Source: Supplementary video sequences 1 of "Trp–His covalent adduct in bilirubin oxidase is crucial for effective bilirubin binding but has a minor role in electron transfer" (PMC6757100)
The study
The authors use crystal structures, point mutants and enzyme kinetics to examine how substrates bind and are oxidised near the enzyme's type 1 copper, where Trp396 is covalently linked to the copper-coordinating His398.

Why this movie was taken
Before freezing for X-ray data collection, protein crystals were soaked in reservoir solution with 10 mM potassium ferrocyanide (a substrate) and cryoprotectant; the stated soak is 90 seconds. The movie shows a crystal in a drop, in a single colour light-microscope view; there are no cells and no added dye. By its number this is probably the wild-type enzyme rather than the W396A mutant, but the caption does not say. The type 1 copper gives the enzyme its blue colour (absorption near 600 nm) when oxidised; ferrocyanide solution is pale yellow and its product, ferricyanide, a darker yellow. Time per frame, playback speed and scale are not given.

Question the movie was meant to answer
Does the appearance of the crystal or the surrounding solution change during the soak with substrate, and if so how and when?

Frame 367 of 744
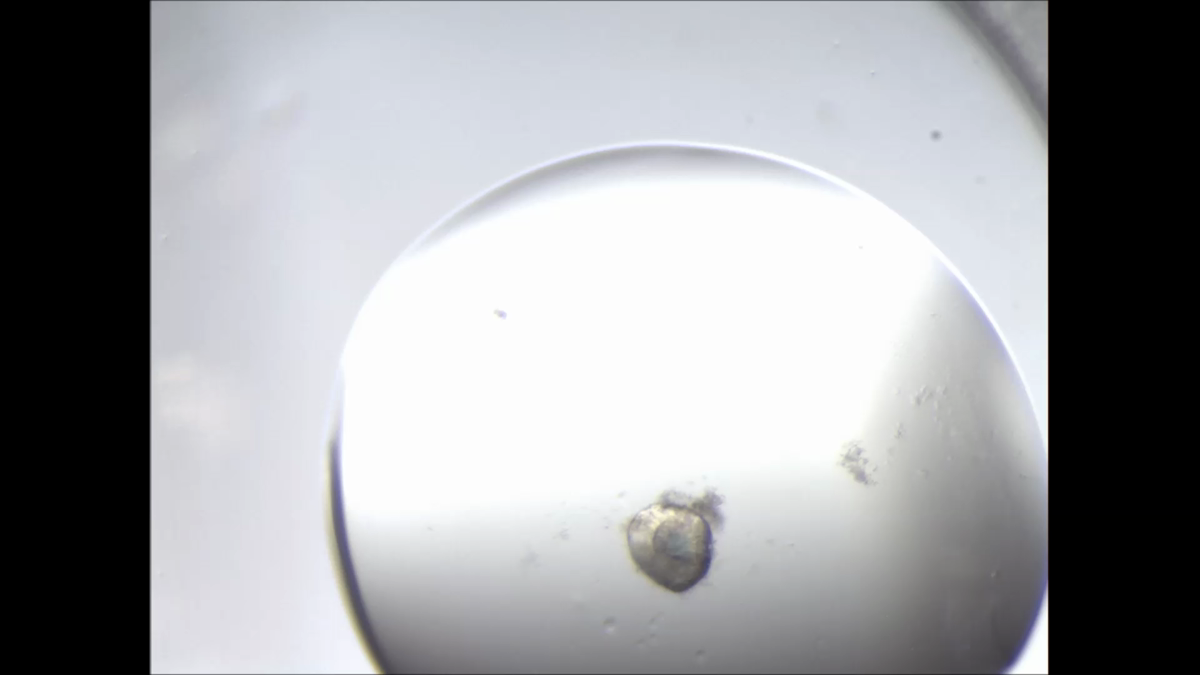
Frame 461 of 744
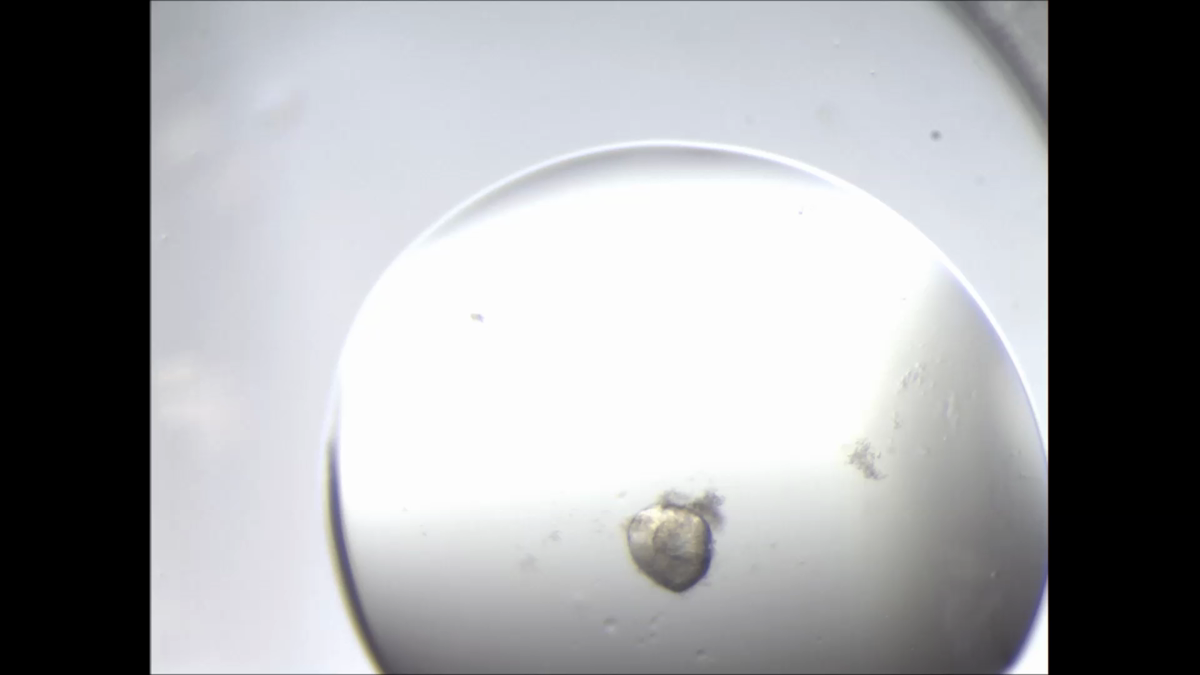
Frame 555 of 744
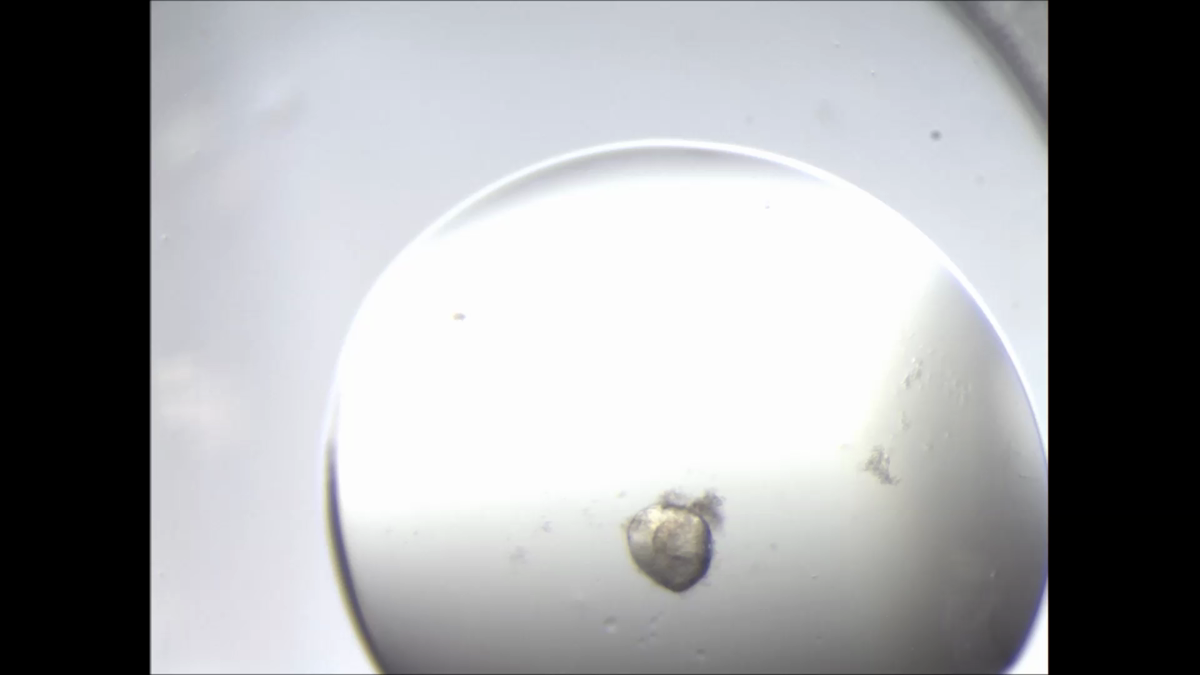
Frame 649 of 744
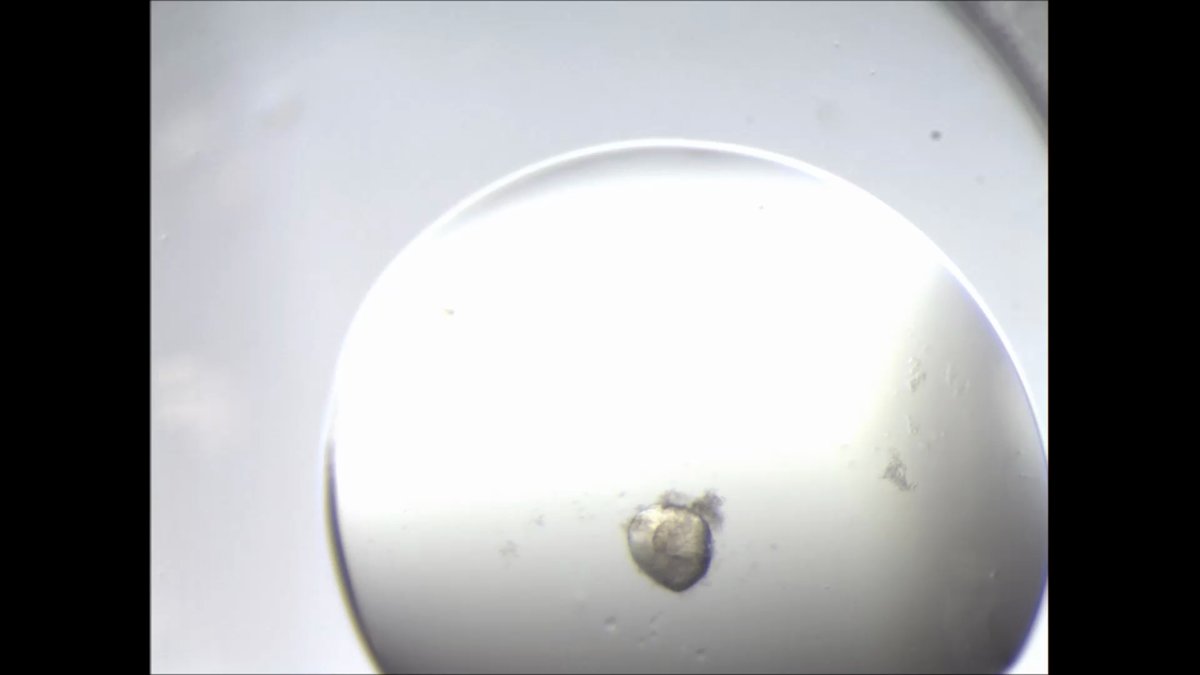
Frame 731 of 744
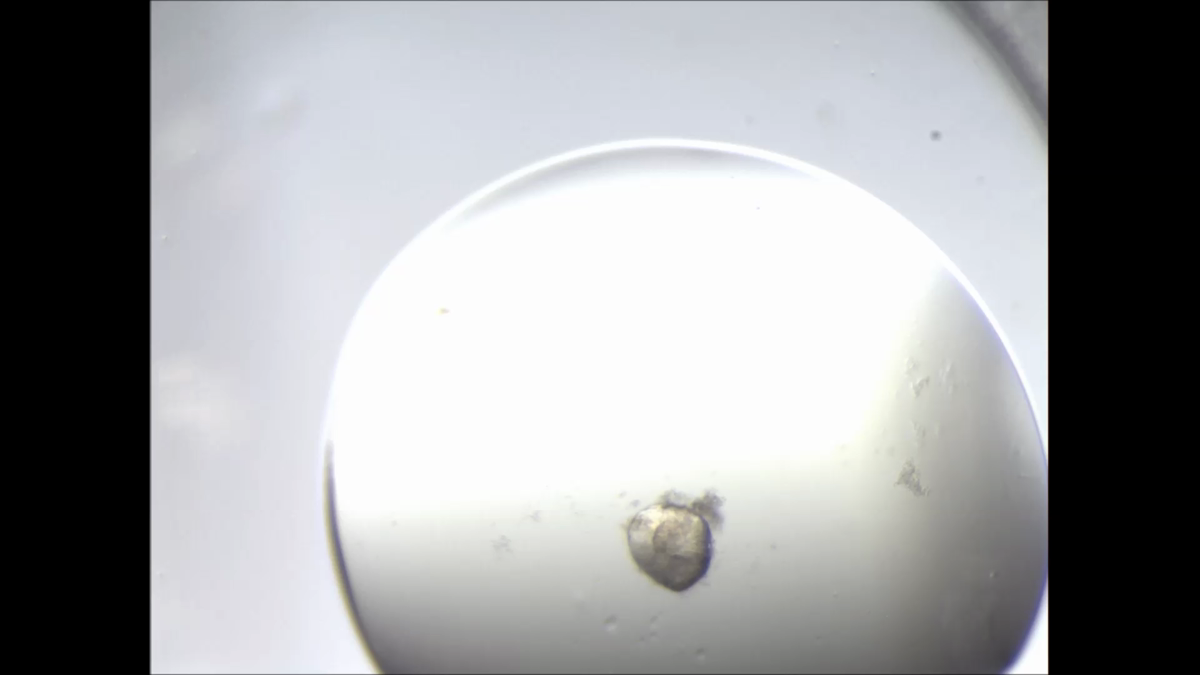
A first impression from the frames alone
The liquid keeps yellowing after the crystal's blue is spent. Frames: the shaded liquid is neutral grey just after the addition and progressively yellow-green later, including after 555 when the crystal no longer changes, while the field outside looks constant. Inference: a one-time discharge of the coppers should stop producing ferricyanide, so continued yellowing suggests slow turnover with type 1 copper held mostly reduced, perhaps limited by O2. Delayed release, dissolved enzyme or non-enzymatic oxidation are open alternatives.

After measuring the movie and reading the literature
Solution keeps yellowing after enzyme crystal loses blue
In both films (two drops, one crystal each), the liquid goes on turning yellow after the blue copper-enzyme crystal has been bleached by its substrate, so yellow product is probably still being made, but no film tests whether the crystal, enzyme dissolved in the drop or plain chemistry makes it.

No movie contains the test that the mechanism needs: there is no crystal-free drop, no enzyme-free blank and no change of oxygen. What follows establishes the order of two colour changes in two drops, and no more.

Bilirubin oxidase is blue while its type 1 copper is oxidised. Ferrocyanide reduces that copper and becomes yellow ferricyanide; oxygen then takes the electrons at the trinuclear cluster. If a crystal discharged only once, yellowing should end soon after the blue goes.

It does not in either drop. In the wild-type drop the crystal is 98% bleached by frame 501, when the liquid has made 62% of its eventual change; yellowing then continues at about three quarters of its earlier rate. After that point 488 of 494 liquid blocks become yellower, against 319 of 661 outside the drop, where the mean change is nil. In the W396A drop, after the crystal reaches its plateau near frame 241, 513 of 538 liquid blocks yellow, against 59 of 120 outside. Before then the W396A signal is weaker, and one region is no better than outside.

One point weakens the wild-type case. Late on, the blue signal hardly falls; red and green rise instead. The shift survives comparison at equal brightness, and earlier brightening left colour unchanged, so I keep it, but it is a relative shift. In W396A blue itself falls.

Continued enzymatic oxidation is the likeliest cause: substrate is in excess, the enzyme is fast at pH 6, and a rough single-discharge budget is too small. Where it happens is not shown. The wild-type liquid yellows slightly less far from the crystal, a real trend that fits some release from it and that path length explains only in part. In W396A the trend is reversed. Dissolved enzyme in the mother liquor therefore fits at least as well as the crystal, and nonenzymatic oxidation remains possible. Oxygen limitation is untested; the reduced trinuclear cluster in Fig. S13 is merely compatible with it.

The paper already states that crystals bleach and that the soak darkens from pale to darker yellow, and assigns both. Figures 1-4 and supplementary Figs S5 and S13 do not plot drop colour. The nearest independent paper opened follows tyrosinase crystals by product colour (PMC5544008). What is left as new is the order in time. It is expected for an oxidase in excess substrate, and serves mainly as a caution against reading the yellow soak as turnover in the crystal.

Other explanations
1. Nonenzymatic oxidation or acid chemistry of ferrocyanide: about 13%. For: near-constant rate and both drops fit equally well. Against: expected to be slow over 90 s (general knowledge, untested; no blank).

2. Delayed escape of ferricyanide from a single discharge: about 9%. For: weak WT fall-off with distance; about 25% slowing. Against: W396A liquid does not slow after bleaching and rises away from the crystal; rough budget too small. A release model was not fitted.

3. Mixing, evaporation or drop-shape change: about 5%. For: late WT shift comes with brightening rather than loss of blue. Against: persists at fixed brightness; earlier brightening had no colour effect; W396A loses blue itself.

4. Camera, white balance, compression: about 1%. Outside field flat.

5. Turnover in the crystal limited by O2 (first reader's version): about 30%, counted within the best explanation. For: a check. Against: nothing separates crystal from solution, and O2 was never varied.

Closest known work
Nearest: PMC6757100, the source (passages and Figs 1-4, S5, S13 opened). Same: both colour changes and their cause. New: only their order in time, yellowing outlasting bleaching in 2 of 2 drops.

Nearest independent paper opened: PMC5544008 (passages). Same: copper-oxidase crystals in substrate drops followed by colour. Differs: apple tyrosinase, product darkens the crystal; the passages I read do not compare crystal with liquid.

PMC6487685 (passages). Same: Fe(CN)6 couple removes a laccase's 608 nm band. Differs: anaerobic equilibrium in solution.

PMC2064922, PMC6337666: search openings only, background. The Streptomyces laccase ferricyanide crystal paper cited by the source was not found.

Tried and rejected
- Illumination drift: rejected.
- Brightness-coupled tint: rejected as the whole cause, though the late WT shift does coincide with brightening.
- Liquid simply following crystal bleaching: rejected.
- Crystal-centred source: not established; slopes with distance have opposite signs in the 2 drops.
- My earlier view that path length may explain the WT fall-off: tested, inconclusive.
- Ferricyanide concentration: bound only.
- WT against W396A rates: not compared; drops, volumes and lighting differ.

